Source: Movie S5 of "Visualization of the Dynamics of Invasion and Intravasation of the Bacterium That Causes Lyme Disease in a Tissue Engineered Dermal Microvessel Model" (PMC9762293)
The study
The authors grow human dermal microvascular endothelial cells as a perfused tube (about 150 µm wide) in type I collagen matrix, inject fluorescent Borrelia burgdorferi into the matrix about 900 µm away to simulate a tick bite, and film how the bacteria move in the matrix and behave at the vessel.

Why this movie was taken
It is one of several close-ups of single bacteria at the vessel wall. Green: B. burgdorferi (B31-A3 strain) expressing GFP. Magenta: endothelial cells labelled with CellTracker Deep Red. Single panel, live confocal imaging at 20x focused on the equatorial plane of the vessel, 24 or 48 h after inoculation (which one is not stated for this movie). The white arrow marks the bacterium of interest. The printed clock runs from 00:00 to 00:24 (mm:ss), one frame per second. Scale bar 25 µm. No label says which side of the magenta layer is lumen and which is matrix.

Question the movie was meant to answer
How does an individual bacterium move when it is at the endothelium, and where is it relative to the endothelial layer over time?

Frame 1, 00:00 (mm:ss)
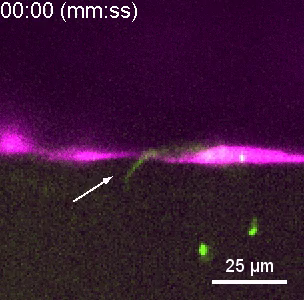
The endothelium here is a single layer of human dermal microvascular cells, seen edge-on, separating perfused lumen from collagen. Each cell is thick at its body, probably around the nucleus, and tapers to thin margins where neighbours meet and junctions normally restrict passage. *B. burgdorferi* is a long, thin spirochete. From other work, its flagella lie in the periplasm, wound around the cell cylinder, and their rotation drives waves along the whole body, letting it push through dense matrix. To spread from a tick bite it must cross this barrier, and the movie asks how one bacterium moves there and on which side it lies.

The matrix is probably on the side holding two compact GFP-bright bacteria, perhaps seen end-on, with the lumen opposite, where diffuse CellTracker haze would fit out-of-focus vessel wall.

The marked spirochete is already engaged with the wall. About 10–15 µm of its body slants through the presumed matrix to a thinly labelled stretch between two cell bodies, where it bends. Fainter GFP continues along the presumed luminal face toward the neighbouring cell body, possibly the same bacterium out of focus. It may be partway across, near a junction, but CellTracker fills cytoplasm and cannot show junctions, and one frame gives no direction of travel.

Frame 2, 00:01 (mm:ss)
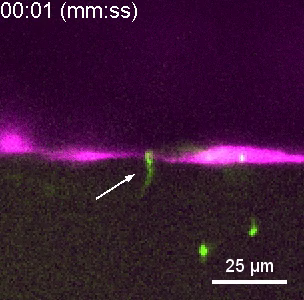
The spirochete is alive and flexing while its upper end stays at the wall. Within one second its free part swings from a slant to nearly perpendicular to the endothelium, the free tip shifting about 6 µm, while the contact point at the thin stretch between cell bodies barely moves. That suggests one end is held, by adhesion or by being wedged in a gap, while flagellar rotation bends the rest. The two compact bacteria stay put, so drift cannot explain the swing. A sideways sweep this quick also implies loose or porous collagen beside the wall, if that side is matrix.

The body on that side is still about 15 µm long or slightly more, so there is no sign of net advance across the layer. GFP along the opposite face has faded by about half over the 6–7 µm next to the contact point, but is unchanged near the neighbouring cell body. Only the fading part can belong to this bacterium. It may be a short luminal piece being drawn back into the matrix, or one leaving the focal plane, while the steady part is probably another, out-of-focus spirochete. The endothelial cells show no visible response.

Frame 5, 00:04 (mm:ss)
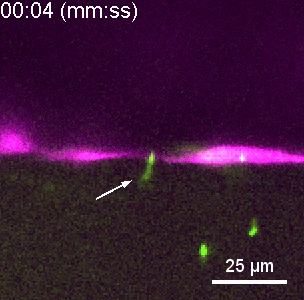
The spirochete is working at the wall without passing through it. Its body keeps its length for a second, then within the next second draws up into a kink against the endothelium, with a short side bend and only about 9 µm visible, before partly straightening to about 12 µm. Its wall end shifts only 1–2 µm along the thin stretch and no new length emerges on the presumed luminal face, so the shortening is not transmigration. The body probably buckles and tilts out of the confocal plane, which would fit its faint, spread free end.

In other work, *B. burgdorferi* flexes in place when the flagellar bundles at its two ends rotate in the same sense, and swims when they rotate oppositely. Such flexing may let it probe for a gap or pull against an adhesion, though neither is shown here.

GFP beside the neighbouring cell body stays put through these bends, further evidence that it is not part of this bacterium. The endothelial layer is unchanged.

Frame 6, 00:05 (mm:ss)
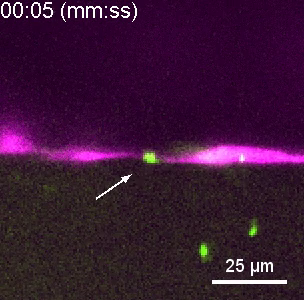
The spirochete has drawn its free body up against the endothelium. Within one second, the roughly 11 µm length reaching into the presumed matrix is gone, leaving a compact, brighter GFP patch about 5 by 4 µm at the same thin stretch between cell bodies. The wall end has barely moved, so this looks like a stronger version of the earlier kinking around a held end.

The brightness suggests that more of the body is now stacked within the optical section, either folded on itself or turned to run through the imaging plane along the wall. The patch is wider than the two compact bacteria in the presumed matrix, which slightly favours folding over a simple end-on view.

The patch overlaps the line of the endothelium, so the bacterium could be lodged in the layer or pressed against its outer face; the optical resolution cannot separate these. No GFP extends from it to the presumed luminal side, so crossing is not shown. The neighbouring endothelial cells keep their shape.

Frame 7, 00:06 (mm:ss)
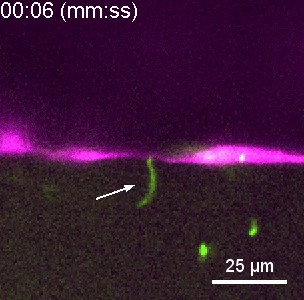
The spirochete has sprung back out from the wall, so the compact state was a reversible posture rather than entry into the endothelium. Within one second the patch opens into a thin, smoothly curved body about 17–18 µm long, reaching back into the presumed matrix with its free end hooked to one side. Its wall end stays at the same place along the thin stretch between cell bodies, but slips back about 2 µm to the matrix-facing edge of the layer. Any tether there is therefore loose, or the tip slides in and out of a shallow pocket.

This is the greatest length seen so far on that side, and most of the body's GFP now lies below the layer, so little of it can be hidden in or beyond the wall. Re-extension this fast probably combines flagella-driven bending with elastic recoil of the cell cylinder. The dimmer GFP fits the same body spread out, whether it had been folded or turned through the imaging plane.

The endothelial layer shows no lasting gap or deformation where the patch had been, and the GFP beside the neighbouring cell body is unchanged.

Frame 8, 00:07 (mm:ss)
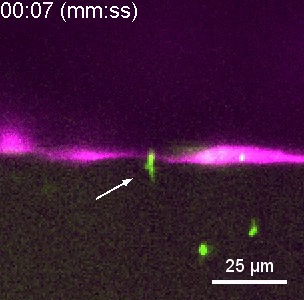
The spirochete has drawn its free body back to the endothelium a second time, so it is cycling between extended and compact postures around the same site. Within one second the curved 17–18 µm body becomes a brighter, nearly straight rod about 11 µm long, perpendicular to the wall, with a short spur on one side. The spur and brightness suggest that part of the body is doubled back on itself, probably by flagella-driven bending.

The wall end moves forward by 2–3 µm, undoing its slip of a second earlier and returning to the level within the thin stretch where it sat before. Both ends therefore shift toward the wall, so the bacterium makes a short forward stroke as well as folding. However, this advance is too small to account for the 6–7 µm of lost length, and it gains no new ground toward the presumed lumen. The tip may be in a gap at the cell margins or lie over or under the layer; the optical resolution cannot tell. The endothelial margins on either side have not visibly parted or bent.

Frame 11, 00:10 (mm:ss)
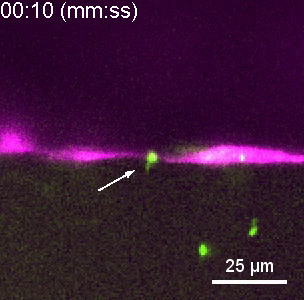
The spirochete goes through another bend-and-gather cycle at the same site, still without progressing across the endothelium. It stays a short, bright rod for a second, then opens into a C-shaped arc about 12 µm long, with its free end curling sideways in the presumed matrix. During the next second it collapses into a patch about 4 µm across, with a short tail still pointing into the matrix.

Through all of this the wall end shifts by less than 1 µm, so the changes come from the free body and the tip is again held or wedged, at least for these seconds.

The arc suggests how the patch forms: flagellar rotation probably coils the body against its held end, and the coil may also turn through the imaging plane. The patch lies in line with the thin stretch between the cell bodies, so it could be lodged there or pressed against it. No GFP emerges beyond it, and the endothelial cells keep their shape.

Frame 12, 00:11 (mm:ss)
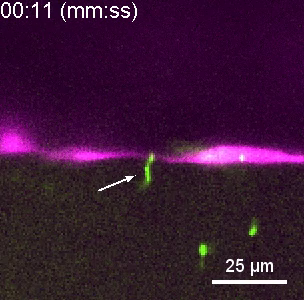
The spirochete has uncoiled from the wall again, so this third compact state was also a passing posture rather than entry into the endothelium. Within one second the patch opens into a thin body about 12 µm long that runs back into the presumed matrix. It follows the line of the short tail seen a second earlier, as if a coil were paying out along it. Its wall end stays within about a micrometre of the same site, still consistent with a held tip.

The body is bent into a wave: a slanted piece at the wall, a straight middle and a dim, hooked free end. Flagellar rotation probably drives these bends, and the dim end is probably leaving the focal plane, so the true length may be greater.

One of the compact bacteria in the presumed matrix now shows a faint tail of about 5 µm, supporting the idea that it is a long cell seen mostly end-on. The endothelial margins have not visibly changed.

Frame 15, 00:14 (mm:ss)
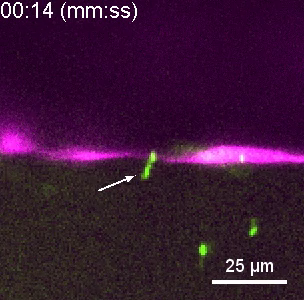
The spirochete stays at the endothelium and changes shape there, with no sustained crossing. It first gathers to about 8 µm, with a GFP-bright thickening at the thin stretch between the cell bodies. A second later its wall end is slim again and the free end is thicker. It then settles into a nearly straight, slanted rod about 9–10 µm long, some 2–3 µm shorter than at the start.

The thickening's shift from wall end to free end could be a flagella-driven bend travelling along the body, or separate folds at each end; one image per second cannot tell these apart. Either way, the gathering is no longer confined to the held end. The missing length is probably doubled back or tilted out of focus.

The wall end advances less than 1 µm toward the presumed lumen, too little to show entry. Its fixed position, with the compact bacteria also still, continues to favour tethering or wedging. The endothelial margins do not visibly part.

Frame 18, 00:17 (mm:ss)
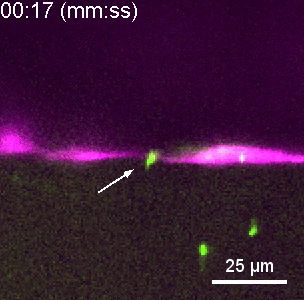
The spirochete has gathered against the endothelium again, and most of its visible body now lies at or just beneath the layer. For two seconds it stays about 10 µm long, its free end briefly thickening and bending sideways before it straightens. Within the next second the free end draws in by about 4 µm, leaving a stubby body about 6–7 µm long at the same thin stretch between cell bodies.

The wall end again shifts by no more than about 1 µm, and no distinct length appears on the presumed luminal side. The shortening therefore comes from the free end, as in the earlier reversible cycles. The stub is more densely bright than the rod was, as a folded body would be, yet its summed GFP falls by roughly two-fifths. Part of the body has therefore probably tilted out of the focal plane, perhaps along the wall, although signal saturation hides some of the total. Slipping into a gap at the cell margins remains possible, but the endothelial margins have not visibly parted. Whether it re-extends will help separate these.

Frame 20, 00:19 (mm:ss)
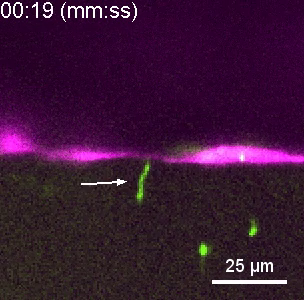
The spirochete has re-extended into the presumed matrix, and its wall end has let go or slipped back, farther than it did at 00:06. For one second it stays gathered at the thin stretch between the cell bodies, paying out only 1–2 µm. Within the next second it becomes a slim, gently bent rod about 14 µm long. Its free end reaches roughly 10 µm deeper, while its wall end retreats about 3–4 µm, to the matrix-facing edge of the endothelium.

The idea of a permanently held tip no longer fits: the attachment is probably weak, reversible or able to slide. The tip may still touch the wall. Flagellar rotation probably drove the uncoiling and may also have pulled the whole body backward, perhaps through a change in rotation sense, which the movie cannot show. In living mouse vessels, *B. burgdorferi* partway through the wall also shuttles back and forth with little net progress (PMC2408724).

The thin CellTracker layer looks continuous where the patch had overlapped it, with no resolvable gap left behind. Nearly nine-tenths of the body's GFP is now below the layer, so the last compaction was not completed entry.

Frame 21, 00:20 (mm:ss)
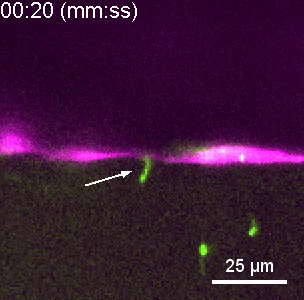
The spirochete has moved back onto the endothelium, so its retreat a second ago was brief. Its free end draws in by about 6 µm, while its wall end regains 2–3 µm and again overlaps the thin stretch between the cell bodies. Both ends shift toward the wall, so the body makes a forward thrust of at least 2 µm. The visible body also shortens from about 14 to 10 µm, so folding or tilting accounts for the rest.

The share of its GFP at the layer rises from about a tenth to a third, and the wall half is now dimmer and broader than the free end, as if bent up against the layer or beginning to leave the focal plane. A tip entering a gap out of plane would look similar, but no distinct length emerges on the presumed luminal side and the endothelial margins do not visibly part.

Returning to the same spot fits a sliding or quickly re-formed adhesion, or a channel in the collagen that guides the tip back.

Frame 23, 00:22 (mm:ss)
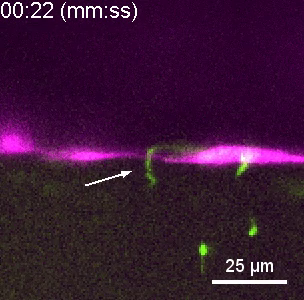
The spirochete now spans the endothelium, probably because its leading half has just pushed through. Within one second, GFP becomes continuous from the presumed matrix through the thin stretch between cell bodies, then turns sharply along the presumed luminal face for about 15 µm to the neighbouring cell body. About half of the bacterium's GFP is now on the luminal face, and the matrix share has fallen from about two-thirds to a quarter.

The summed GFP is almost the same as a second earlier, when none lay on that face. That fits one body moving across better than a second bacterium, or a hidden arm swinging into focus, either of which should add signal. The luminal arm lies flat along the wall, so flow is probably laying it downstream.

A second later the crossing partly reverses: the luminal arm dims to about a third of the GFP, while the matrix end brightens and hooks the other way. The back-and-forth motion therefore seems to continue with the body in the passage, though tilting could add to this.

Another GFP-bright rod, about 5 µm long, appears beneath the neighbouring cell body, continuous with a spot already there, probably a second spirochete swinging into focus. The endothelial margins have not visibly parted.

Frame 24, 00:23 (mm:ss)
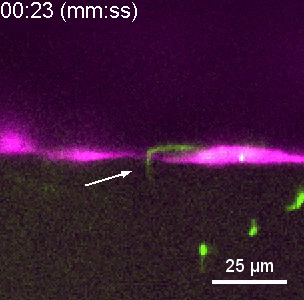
The spirochete is now mostly through the endothelium. GFP runs as a single thin line from the presumed matrix through the thin stretch between cell bodies, then turns nearly at a right angle along the presumed luminal face. That arm, about 15 µm long, is sharper and brighter than a second ago and holds about three-fifths of the bacterium's GFP. The matrix end has lost its hook and shrunk to a faint, straight thread about 6 µm beyond the layer, with only a few per cent.

Summed GFP is unchanged, so the body has probably slid forward again rather than just tilted, undoing the slip of the previous second. Some of the matrix end may still lie out of focus. The sharp, stationary bend suggests a narrow passage that the body threads, with the part already in the lumen probably pressed along the wall by flow. The endothelial margins have not visibly widened.

Under the neighbouring cell body, the short rod is gone but its spot remains, consistent with a second spirochete swinging out of focus while held there. Another has sharpened in the presumed matrix, where only haze was visible before.

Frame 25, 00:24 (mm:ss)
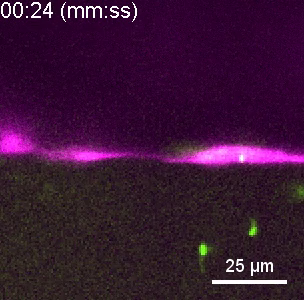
The spirochete has left the site it had used throughout the movie, most likely by completing its passage into the lumen. Within one second the matrix thread, the luminal arm and the sharp bend between the cell bodies all vanish. The compact bacteria and the endothelium remain sharp, so the focus did not shift.

A second earlier most of its GFP was already on the presumed luminal face, so little was left to pull through. The last step needs only several micrometres in a second, within the roughly 10 µm per second reported for *B. burgdorferi* sliding back and forth through mouse vessel walls (PMC2408724). Once the rear end is free, flow would carry the cell out of view at once. Retreat into the matrix would have to reverse the last second's advance and leave no trace in focus, so it is less likely. The exit itself falls between two frames and was not captured.

The dim GFP haze beside the neighbouring cell has not changed as the bacterium left, so it belongs to something else, probably another spirochete out of focus. The thin endothelial stretch looks continuous, with no resolvable gap. The spirochete that had sharpened deeper in the matrix has blurred again, showing how quickly these cells leave the plane.

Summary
A single layer of endothelial cells separates the vessel lumen from collagen, and a *B. burgdorferi* cell works at its thin stretch between two cell bodies. From other work, periplasmic flagella bend the whole spirochete, letting it swim or flex in place. From 00:00 to 00:20 its body lies mainly on the presumed matrix side, with one visible end at or near the wall. It repeatedly gathers and re-extends, from a compact patch (00:05) to about 17–18 µm (00:06), with further compact states near 00:10 and 00:17. The wall end mostly shifts by 1 µm or less, but slips back about 2 µm at 00:06 and 3–4 µm at 00:19, and returns within a second each time. At 00:21 GFP runs from the matrix, through the layer and about 15 µm along the presumed luminal face. The luminal share of the bacterium's GFP is about half at 00:21, a third at 00:22 and three-fifths at 00:23, when only a few per cent remains in the matrix. By 00:24 the bacterium has gone. The endothelial cells keep their shape, with no resolvable gap.

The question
The movie answers largely. The bacterium stays at one site and bends, coils and shuttles back and forth within seconds (00:05–00:06, 00:10–00:11, 00:19–00:20), with no lasting advance for 20 seconds. It then crosses most of the layer within about three seconds (00:21–00:23), with one partial slip back. Summed GFP stays nearly constant while it moves from the matrix to the luminal face, which favours a single body passing through over two overlapping cells or a tilt into focus. The authors also list this movie as back-and-forth motion in the matrix before transmigration. The final exit falls between 00:23 and 00:24, and one optical section cannot show it. Which side is lumen is inferred, though the authors' legend places the back-and-forth motion in the matrix, which agrees.

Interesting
First, many strokes at one site fail before one succeeds. The delay could be a loose adhesion, a search for a gap, or a passage that admits the tip only at certain angles. I am confident of the restricted position and the late, fast crossing, but not of the cause. In mouse vessels, spirochetes leaving the blood also show a long phase of back-and-forth motion between rapid first and last steps (PMC2408724). Fast volumetric imaging of adhesin mutants, with labelled collagen, could separate these.

Second, the site lies between cell bodies, and the endothelium shows no visible opening even while GFP spans it. The bacterium may use a junction or a very narrow pore through a cell. Other work disagrees: escaping spirochetes were seen mostly at junctions in mouse vessels (PMC2408724), but entry through cells was reported in cultured human microvascular layers (PMC11792520). Confidence is low here, because CellTracker marks neither junctions nor membranes. Live VE-cadherin and membrane labels, with a perfused dextran tracer, would test the route and any leak.

Third, two other spirochetes in the presumed matrix stay in place for 24 seconds, while one shows a faint tail that fluctuates early and becomes steady from about 00:17. They may be cells seen end-on, held by collagen and flexing, or rounded or dying cells. I am moderately sure that they stay put, less sure why. Longer 3D imaging with a viability dye would tell.

